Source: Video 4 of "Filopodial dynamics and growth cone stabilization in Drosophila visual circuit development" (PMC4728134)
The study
The authors culture developing Drosophila pupal eye-brain complexes in an imaging chamber and use two-photon microscopy to follow the axon endings (growth cones) of R7 photoreceptors in the medulla, a visual neuropil, over hours and from minute to minute.

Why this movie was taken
It is the second of two movies of fast filopodial dynamics and covers later stages. The brains are cultured ex vivo; no treatment is stated. All photoreceptors carry membrane myr-mRFP (red in the opening image); a sparse subset of R7 cells carries membrane CD4-tdGFP (green). Two sessions are shown, starting at P+40% (22 h) and P+52% (9 h); P+% is the percentage of pupal development. Slow imaging of the overall structure (every 30 min) alternates with fast, higher-resolution imaging (every 1 min). Fast sequences are at P+40%, P+50% and P+60% (same two growth cones), then P+52% and P+62% (caption: three others; the last frame shows two per stage, side by side, in orange-brown). The movie includes title cards and fades. Scale not given.

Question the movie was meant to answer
How do the filopodia of individual R7 growth cones behave from minute to minute, and do their behaviour and shape differ between stages?

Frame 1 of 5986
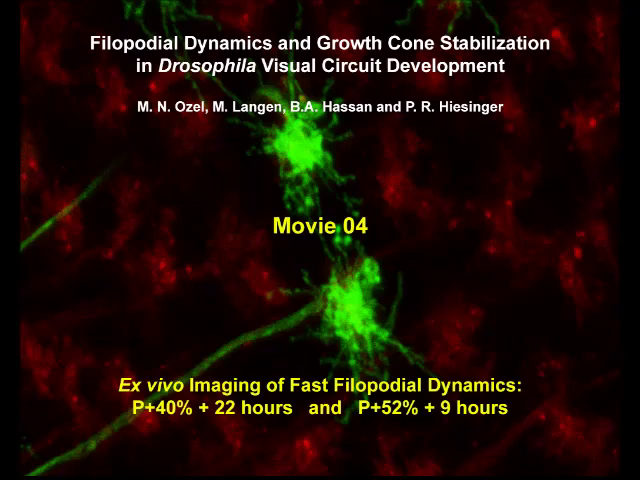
R7 photoreceptors each send one axon from the eye into the medulla, where it ends in a growth cone within its own column. The growth cone's thin filopodia are generally built on actin bundles, extending by polymerisation at the tip and withdrawing as the actin flows back and disassembles. From other work, R7 endings have already reached their early target layer by mid-pupal life, and synapses form mainly in the second half of pupal development. Filopodia at these stages therefore probably sample neighbours and help the ending settle among its partners, rather than steer a long-distance search.

Here the sparse CD4-tdGFP membrane label isolates two R7 endings, while myr-mRFP marks the surrounding photoreceptor terminals in patches. One axon runs as a smooth, unbranched shaft into its growth cone, so outgrowth of protrusions is concentrated at the ending. Both endings have a dense membrane core bristling with filopodia of unequal length, some carrying bead-like swellings. Several reach into the gap between the two cells, though a projected image cannot prove contact.

This title image gives neither stage nor motion. Minute-scale imaging will test which filopodia persist or turn over, and whether that behaviour and the ending's shape change from P+40% to P+62%.

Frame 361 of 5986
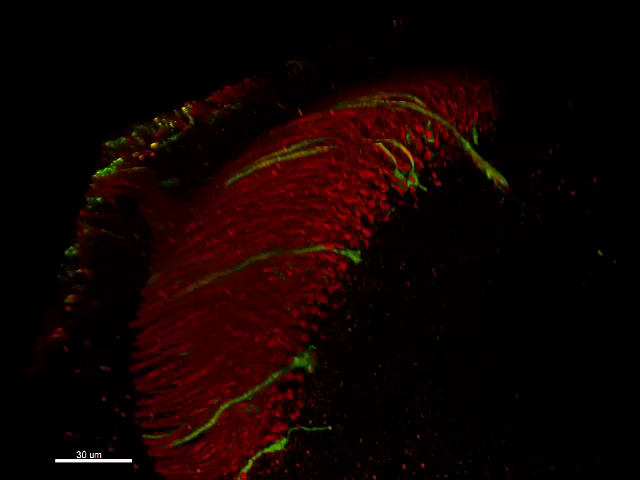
The R7 axons have already been wired into an orderly map at the start of the first culture (P+40%). Photoreceptor axons labelled by myr-mRFP run side by side as a parallel sheet and end in regularly spaced terminals at the sheet's inner edge. This order generally preserves the eye's spatial layout, with one R7 and one R8 per medulla column, so neighbouring points in the visual field stay neighbours in the brain.

CD4-tdGFP picks out single R7 axons within this array. Several end in compact, enlarged growth cones at the terminal front, consistent with endings that have reached their layer and now refine locally. One sends a thin process beyond its swelling, and a thicker labelled fibre passes the front; these may be exploratory extension, an unusual trajectory or another cell type.

The array is seen from a new angle, so its apparent bending is not growth. Filopodial turnover cannot yet be judged at this scale.

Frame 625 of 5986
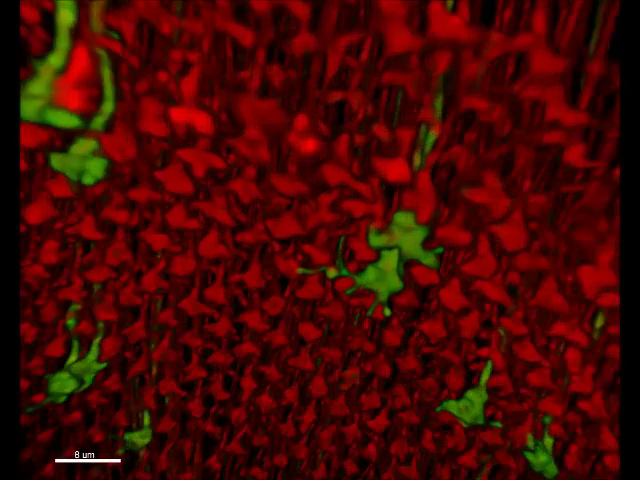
The R7 axons have spread their endings into a curved, two-dimensional lattice one layer deep, so what looked side-on like a sheet with an edge is really a bundle whose tips tile a surface. The labelled layers show R8 terminals stopping nearer the incoming axons and R7 terminals going deeper, so the two cell types are already separated by depth.

Up close, the CD4-tdGFP R7 endings are flattened, lobed growth cones with short filopodia, and the many myr-mRFP terminals have similarly angular outlines. Filopodia from one of two adjoining cells reach several micrometres, past a neighbouring terminal, while its body stays near its place in the lattice. Column boundaries therefore seem to confine the bulk of the ending but not its thin protrusions. In other work, Activin signalling and the adhesion protein Turtle help keep R7 terminals in their columns; neither is tested here.

The apparent enlargement is a change of view, not growth, and turnover remains unmeasured.

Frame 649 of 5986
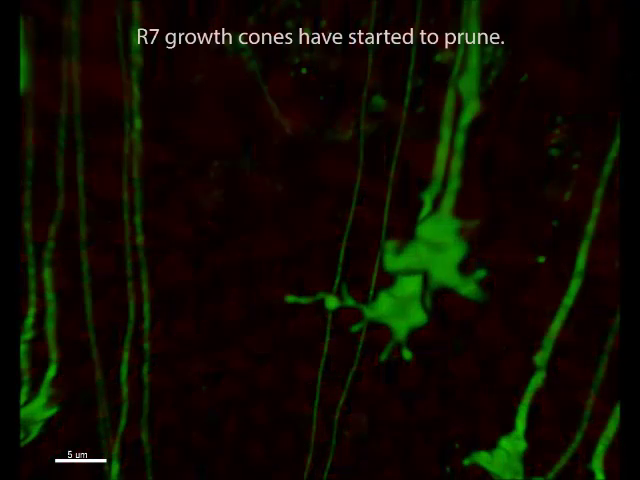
The R7 growth cones are entering the phase in which an ending trims its broad, temporary shape, and the caption says pruning has begun by this stage. Pruning here probably means that actin-supported lobes and filopodia are withdrawn while the axon stays anchored in its layer. No withdrawal is visible yet: the two adjoining cells keep the same lobes and filopodia, so this is one time point and not a before-and-after.

Hiding the myr-mRFP terminals exposes the whole CD4-tdGFP cells. Two shafts run side by side to the pair, fitting one axon per ending, and side branches remain scarce along them. One cell still extends a beaded filopodium roughly 8 µm sideways, and others end in small swellings. In later work, bulbous tips were linked to synapse formation, but shape alone cannot show that here.

The thin fibres crossing the pair are probably R7 axons heading to other columns; one accounts for part of what earlier resembled an upright filopodium.

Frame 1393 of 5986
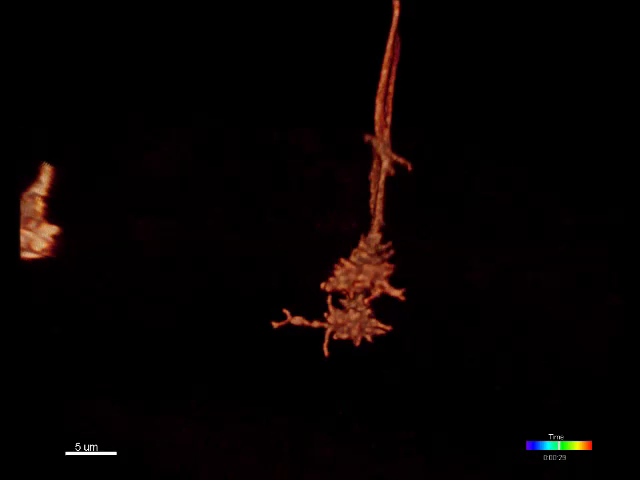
The two R7 growth cones are remodelling their filopodia within minutes while their bodies stay anchored in place, about halfway into the one-hour session at P+40%. The long sideways filopodium of the deeper cell, which the caption marks as stable, still reaches about 5 µm. Its tip has gone from beaded to forked, so a stable filopodium keeps changing at its end. A straight filopodium on the upper cell was lost within roughly the first ten minutes, while a thin one now points downward from the deeper cell.

Probably, actin assembly and disassembly are balanced separately in each filopodium, and adhesion or microtubule entry could spare some from withdrawal; neither is labelled here.

The shafts also protrude: a swelling well above the endings now bears short side processes, so outgrowth is less confined to the growth cone than I first suggested. Neither ending has clearly shrunk, so any net pruning must be slower than this turnover.

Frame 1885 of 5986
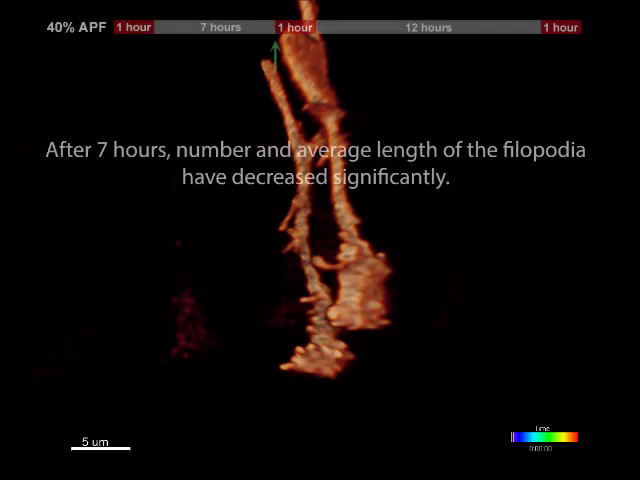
The R7 endings have moved from constant reshaping to net loss of filopodia, becoming more compact by about P+50%. During the first hour, the deeper cell's sideways filopodium lost its fork and shortened from about 5 to 3 µm but survived to the end, while the side processes on the shaft swelling had largely withdrawn. In the seven-hour gap that filopodium shrinks to a stub and is gone: persistence for an hour does not make a filopodium permanent. The upper ending narrows from about 8 µm across, filopodia included, to 6.5 µm within the hour and 4.5–5 µm after the gap, apart from one process toward its neighbour; the deeper one has a narrow neck and a short-fringed foot.

This supports the caption's reported fall in filopodial number and length. Probably fewer filopodia start or withdrawal outpaces growth, with lobe membrane drawn into the core. Short protrusions remain along the shafts, and late in the gap the upper cell's axon forms a swelling about 3 µm wide far above the ending, so membrane is redistributed there too. The changed viewing angle contributes, and these two cells alone cannot exclude a culture effect.

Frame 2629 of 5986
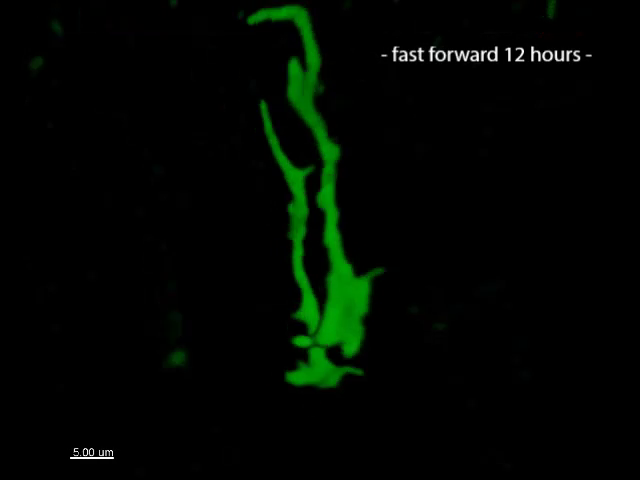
The R7 endings at about P+50% have lost long-lived filopodia but not motility: short ones still come and go while the axons and terminal bodies stay put. The upper ending's 2.5 µm process toward its neighbour's shaft withdraws within about ten minutes, and short fingers then come and go at the same corner. Lobes push out of its deep edge by 23 minutes and are gone by 33, and side filopodia on its shaft, already out by ten minutes, are lost by about 43. This fits the caption that all filopodia now last under 60 min. A thin spur between the shafts survives the hour, though, and one spot on the neighbour's shaft keeps bearing filopodia, so shaft protrusions may follow different rules or not have been counted.

Probably new actin bundles still form, but fewer are stabilised by adhesion or microtubules, so each withdraws soon after it forms.

As the slow imaging resumes, the upper ending remains about 5 µm wide with one roughly 3 µm filopodium, and the deeper one keeps its narrow neck and flat foot. The smoother shafts partly reflect coarser imaging, and the small bulb beside the neck cannot be assigned to either cell.

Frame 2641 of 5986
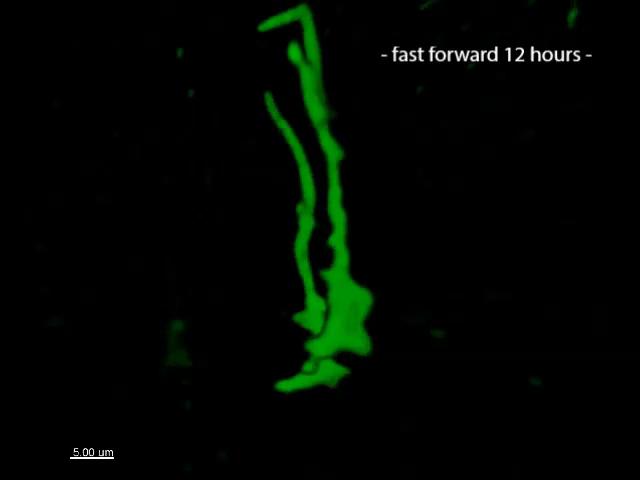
The R7 cells keep remodelling during the fast-forward toward P+60%, redistributing membrane rather than clearly shrinking. The spur between the shafts is gone, and its axon, once widened there, has an even calibre. This weakens my suggestion that shaft protrusions follow different rules: the spur outlasted the minute-scale session but not the slow one. Low bumps remain on the other shaft.

The upper ending has lost its roughly 3 µm filopodium and now has blunt corners, including a new point facing its neighbour's shaft, yet its body is about as large as before. The deeper foot has lost its thin process on one side and extends a blunt lobe on the other, still spanning about 8 µm. Probably filopodial actin disassembles while broader cortex-supported lobes persist.

The deeper neck is now hardly visible, probably hidden behind the upper ending rather than severed. With half-hour sampling, brief filopodia could also be missed.

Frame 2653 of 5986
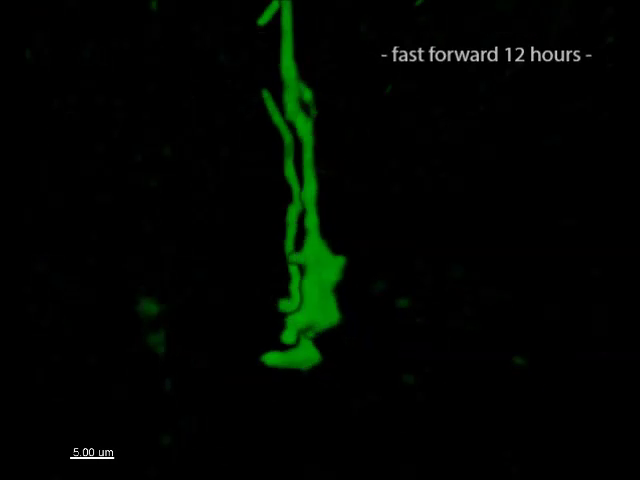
The upper R7 ending holds its size while the deeper one keeps remodelling. The upper body is about 10 µm long and 5 µm wide, little changed, with blunt corners and a smooth taper into the shaft; the shafts now lie closer together, so its slight apparent lengthening could come from tissue movement or rotation. A compact, column-shaped body with few protrusions suggests that cortical actin is now keeping the membrane within the column. A short process reaches across the neighbour's shaft, though this projection cannot show contact.

The deeper cell loses membrane relief: the triangular lobe on its shaft has thinned to a small hook, and its foot has lost a pointed edge, narrowing from about 8.5 to 7 µm into a smooth, thick toe. The foot now rises as a stub behind the upper ending, supporting a hidden rather than severed neck.

The small bulb I could not assign probably belongs to the upper cell, since a rounded knob about 1.5 µm wide at its deep edge is continuous with it. Whether the knob is a new protrusion or a withdrawing one is not yet clear.

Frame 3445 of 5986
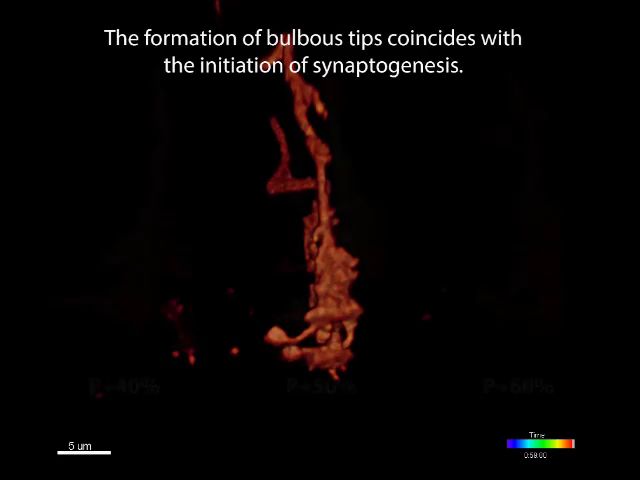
Both R7 endings have switched from losing long filopodia to holding a new kind. About midway through the 12 hours of slow imaging, rounded bulbs appear at the upper ending's deep edge and beside the deeper cell's foot. The deeper cell's bulb stays put. The upper cell's bulb first extends a thin process; in the last few hours a bulb sits nearly 3 µm farther out, and by P+60% it tips a filopodium about 4 µm long. Bulb and stalk hold through the 59-minute session, so persistence for hours is visible here, though half-hour sampling could miss a brief replacement. A smaller knob becomes prominent beneath the upper ending within about half an hour.

Stability is selective even within one protrusion: at about 44–49 minutes the lasting bulb sprouts a spike that soon withdraws, while spikes on the ending and shaft come and go. In other work, wild-type R7 terminals carry one or two bulb-tipped filopodia at a time, and these depend on the seeding factors Syd-1 and Liprin-α (PMC7067798). Probably similar assembly protects these, but no synaptic protein is labelled.

The neighbour's interrupted shaft probably reflects weak rendered signal, not severing.

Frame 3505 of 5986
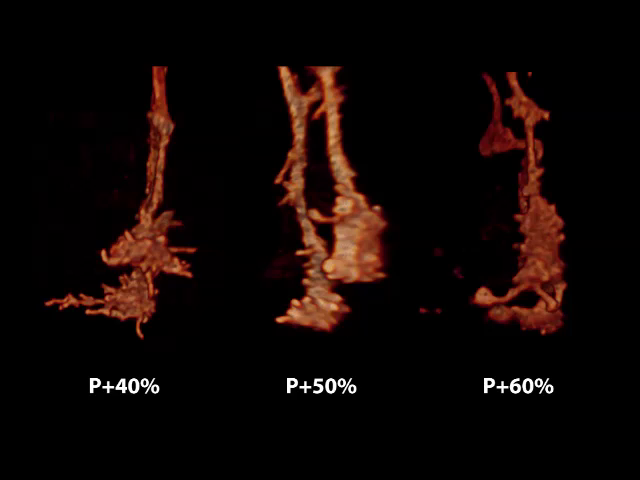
The two R7 endings do not age further here: three stages of the same cells are set side by side, so the change to explain is developmental rather than a new movement. At P+40% both are broad and ragged, with long filopodia. By P+50% the upper ending has become a column-like block and the deeper one a short-fringed foot, and by P+60% the upper ending is taller than wide.

The upper cell's bulb-tipped filopodium at P+60% was made between the last two stages. The forked one at P+40% belonged to the deeper cell, and neither ending carries a comparable long filopodium at P+50%. The deeper cell's foot also ends in a shorter bulb, so each cell has replaced many filopodia with very few. The caption links bulbous tips to the start of synaptogenesis, which fits a shift from general exploration to a few contact-stabilised protrusions, though coincidence in timing does not show cause.

The P+50% upper ending already has a corner knob and a slightly swollen process that was soon lost, so a rounded tip alone does not predict stability. Different views and the missing scale bar limit size comparisons.

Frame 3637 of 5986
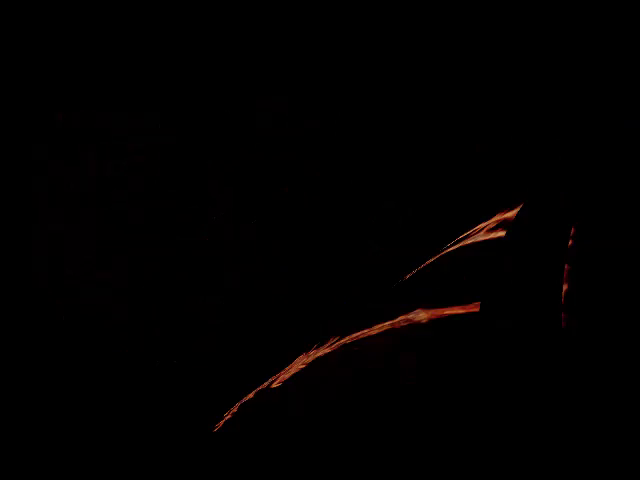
The R7 endings show no new growth, pruning or collapse here. The slender, curved forms are probably the three stage images warped during an editing transition. One keeps the shaft swelling seen at P+40%, and another still has the two converging shafts seen at P+50%, so their narrowing is not axon thinning or loss of the growth cones.

The first session therefore ends with these two cells having exchanged broad, filopodium-rich endings for more compact ones, with a long bulb-tipped filopodium on the upper cell and a shorter bulb on the deeper one at P+60%. The second session, which starts at P+52% with different cells, can test whether that sequence recurs. If other R7 cells also hold a few bulb-tipped filopodia by P+62% while losing most others, selective stabilisation is more likely to be a general developmental step than a peculiarity of this pair. It would not rule out a culture effect, but that session's shorter time in culture (9 h) makes it a useful comparison.

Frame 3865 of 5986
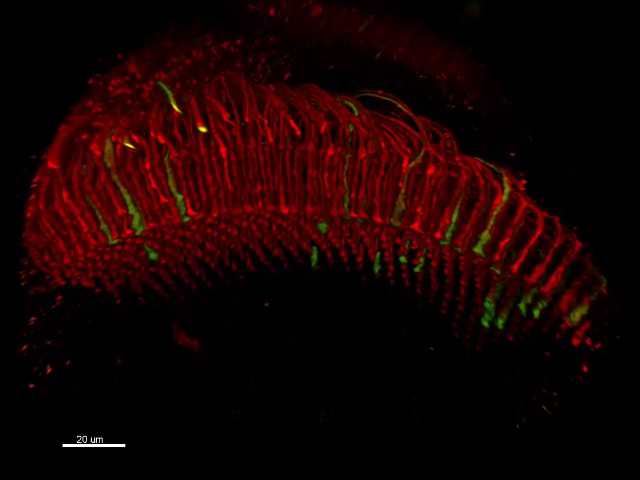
The R7 axons in this second brain, starting at P+52%, have built the same orderly map as those in the first culture. The myr-mRFP terminals tile a curved surface as a regular lattice. Seen side-on, their axons run roughly parallel for about 25 µm and stop along a sharp common front. The apparent lengthening of the axons is rotation of one volume, not growth.

The scattered CD4-tdGFP cells fit within this order. Most end at or near the terminal front as compact, elongated swellings about 4 µm across, roughly one column wide, and some axons thicken gradually toward the tip. That resembles the column-like block of the first pair at P+50%, so compaction probably reflects normal maturation rather than many hours in culture, since this brain had developed further before imaging. Adhesion between neighbouring terminals probably helps keep each ending in its column.

Filopodia are too fine to judge at this scale, so their turnover here remains untested.

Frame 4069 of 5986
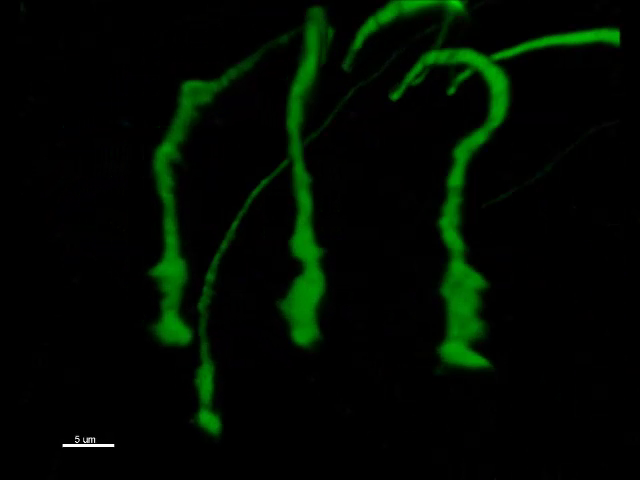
The R7 and R8 axons have finished sorting into separate layers by P+52%, according to the caption, whose arrows mark R7 terminals at the deep front and R8 endings nearer the incoming axons. What remains for R7 is probably local: shaping each terminal and choosing partners within its layer. Nothing ages here; myr-mRFP is hidden and the view closes in on a few CD4-tdGFP cells.

Each R7 axon bends sharply, as expected where fibres enter the medulla from the outer chiasm, then runs down one column to a compact ending. Three endings are about 8–10 µm long and 4–5 µm wide, with blunt or pointed corners but no long filopodia; a fourth, on a thinner axon, is smaller. Several have a swelling above a foot, separated by a waist, so the gradual thickening I described is really stepped. This recalls the first pair's narrow-necked foot, suggesting that shape is not one cell's peculiarity. Fine filopodia may be missed at this resolution.

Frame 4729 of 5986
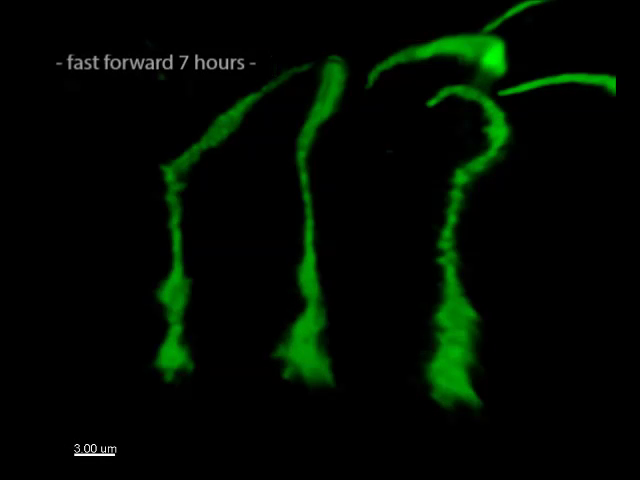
The three R7 endings at about P+52% have few long filopodia left to prune, but they still rework short ones within the hour. This fits the caption that the early stable filopodia are almost gone, and it repeats in other cells what the first pair showed at P+50%. A short process beside the middle ending's upper swelling is lost by 24 min, while its foot spreads a fringe of short fingers by 59 min. Its neighbour extends a side spike that is no longer evident as the slow imaging begins.

The ending with a waist above its foot fills that waist and becomes a continuous wedge, so the stepped shape I described can be temporary. Probably cortical actin and membrane shift locally while adhesion holds the ending in its layer.

The shafts look thinner and rougher, especially the middle one; fading label could exaggerate this, though culture stress is possible. No bulb-tipped filopodium is evident yet; the seven-hour interval now starting will test whether one appears.

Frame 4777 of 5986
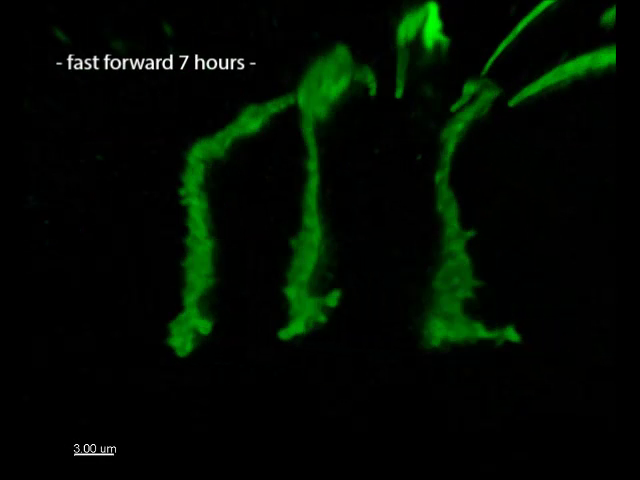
The three R7 endings now each hold one or two thick, blunt-tipped protrusions at the foot, the change this interval was meant to test. The feet first spread, and the middle ending sends out a sideways arm that becomes knobbed. The foot of the sharply bent axon gains a short knob, while the third ending replaces a fan of short fingers with one lateral process about 4 µm long, swollen near its tip. These stay recognisable through the later part of the interval as smaller spikes change, so few protrusions seem to be retained, as at P+60% in the first pair. Partner contact probably stabilises them, but minute-scale imaging must confirm that they persist.

The sharply bent axon roughly doubles in width, to about 1.5 µm, and its waist fills without becoming brighter, suggesting membrane spreads along the column. Compaction therefore does not mean uniform shrinkage. The top of the middle axon, where it bends, also swells from a slim thickening to a rounded mass about twice as wide; this could be local membrane build-up, overlap with the next axon or culture stress.

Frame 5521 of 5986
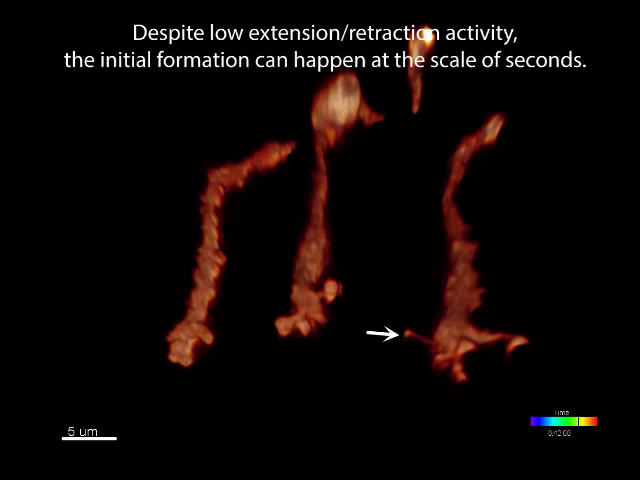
The R7 endings at about P+62% keep a few bulb-tipped filopodia while making new ones very quickly, so low overall turnover does not mean actin growth has become slow. The third ending's sideways filopodium and the middle ending's rounded knobs persist through 42 minutes, giving the minute-scale support I wanted for selective retention. Meanwhile a thin process beside the middle knob shrinks away. At 27 minutes the sharply bent axon's foot puts out a short spike that is all but gone a minute later, and the third ending's process pointing deeper first shows, withdraws and by 30 minutes has regrown.

Between 41 and 42 minutes the third ending also extends a thin filopodium about 2.5 µm long toward its neighbour. Growing that far within a minute needs roughly 40 nm/s, well within the range of actin polymerisation at a filopodial tip, although a faint existing filopodium swinging into view is possible. One-minute sampling cannot resolve seconds. Probably initiation is frequent and stabilisation is the limiting step, with partner contact or synaptic assembly sparing a few; whether this new filopodium survives is not yet shown.

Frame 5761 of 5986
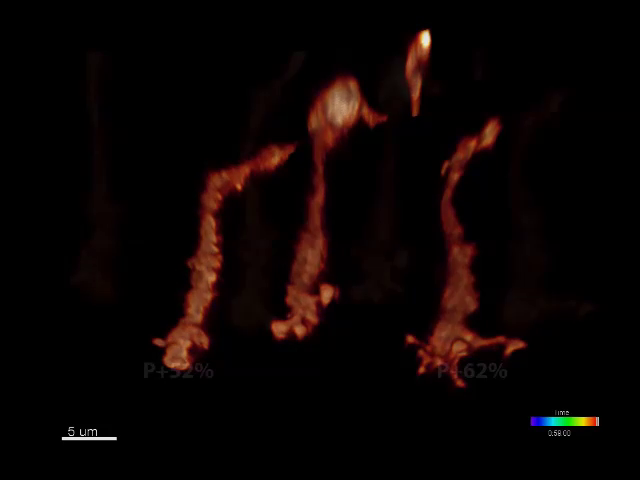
The third R7 ending keeps the newly formed filopodium instead of withdrawing it at once: it is still about 2–2.5 µm long at 58 minutes, some 16 minutes after it appeared. That answers whether it survived the first minutes, but not whether it becomes long-lived. The same cell's sideways filopodium and the middle ending's knobs also last to the end of the session, so selective retention now holds for nearly the full hour.

New protrusions still form beside the retained ones. The third ending adds a cluster of short fingers below the new filopodium by 58 minutes, and its process pointing deeper shortens by 46 minutes and is long again by 53. The sharply bent axon's foot gains a short side process between 44 and 46 minutes, which then lasts to the end. A small nub also appears on the third axon's shaft. Low turnover therefore describes these cells unevenly, the third being the most active. Probably local actin nucleation continues around the foot, while adhesion or synaptic assembly decides which protrusions last; neither is labelled here.

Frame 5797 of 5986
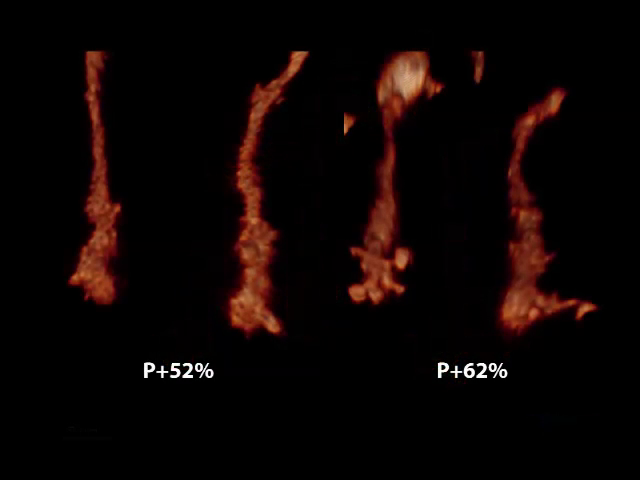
The R7 endings are not moving now. The same middle and third cells are compared across about eight hours, and what differs is mainly the kind of protrusion, not the size of the ending. At P+52% both end in compact, rough bodies with only short, blunt projections. At P+62% the bodies are still roughly 9 µm long and 4 µm wide, but the middle cell carries rounded knobs, at least one set off to the side, and the third holds its swollen-tipped sideways filopodium, about 4–5 µm long.

This repeats the first pair's change in other cells after less time in culture, making a developmental step more likely than a peculiarity of one pair. Probably the cells stop maintaining general exploratory filopodia and retain a few at future synaptic contacts, though no synaptic marker tests this.

The third cell's late fingers are missing because the still evidently comes from early in the session, so they were not withdrawn.

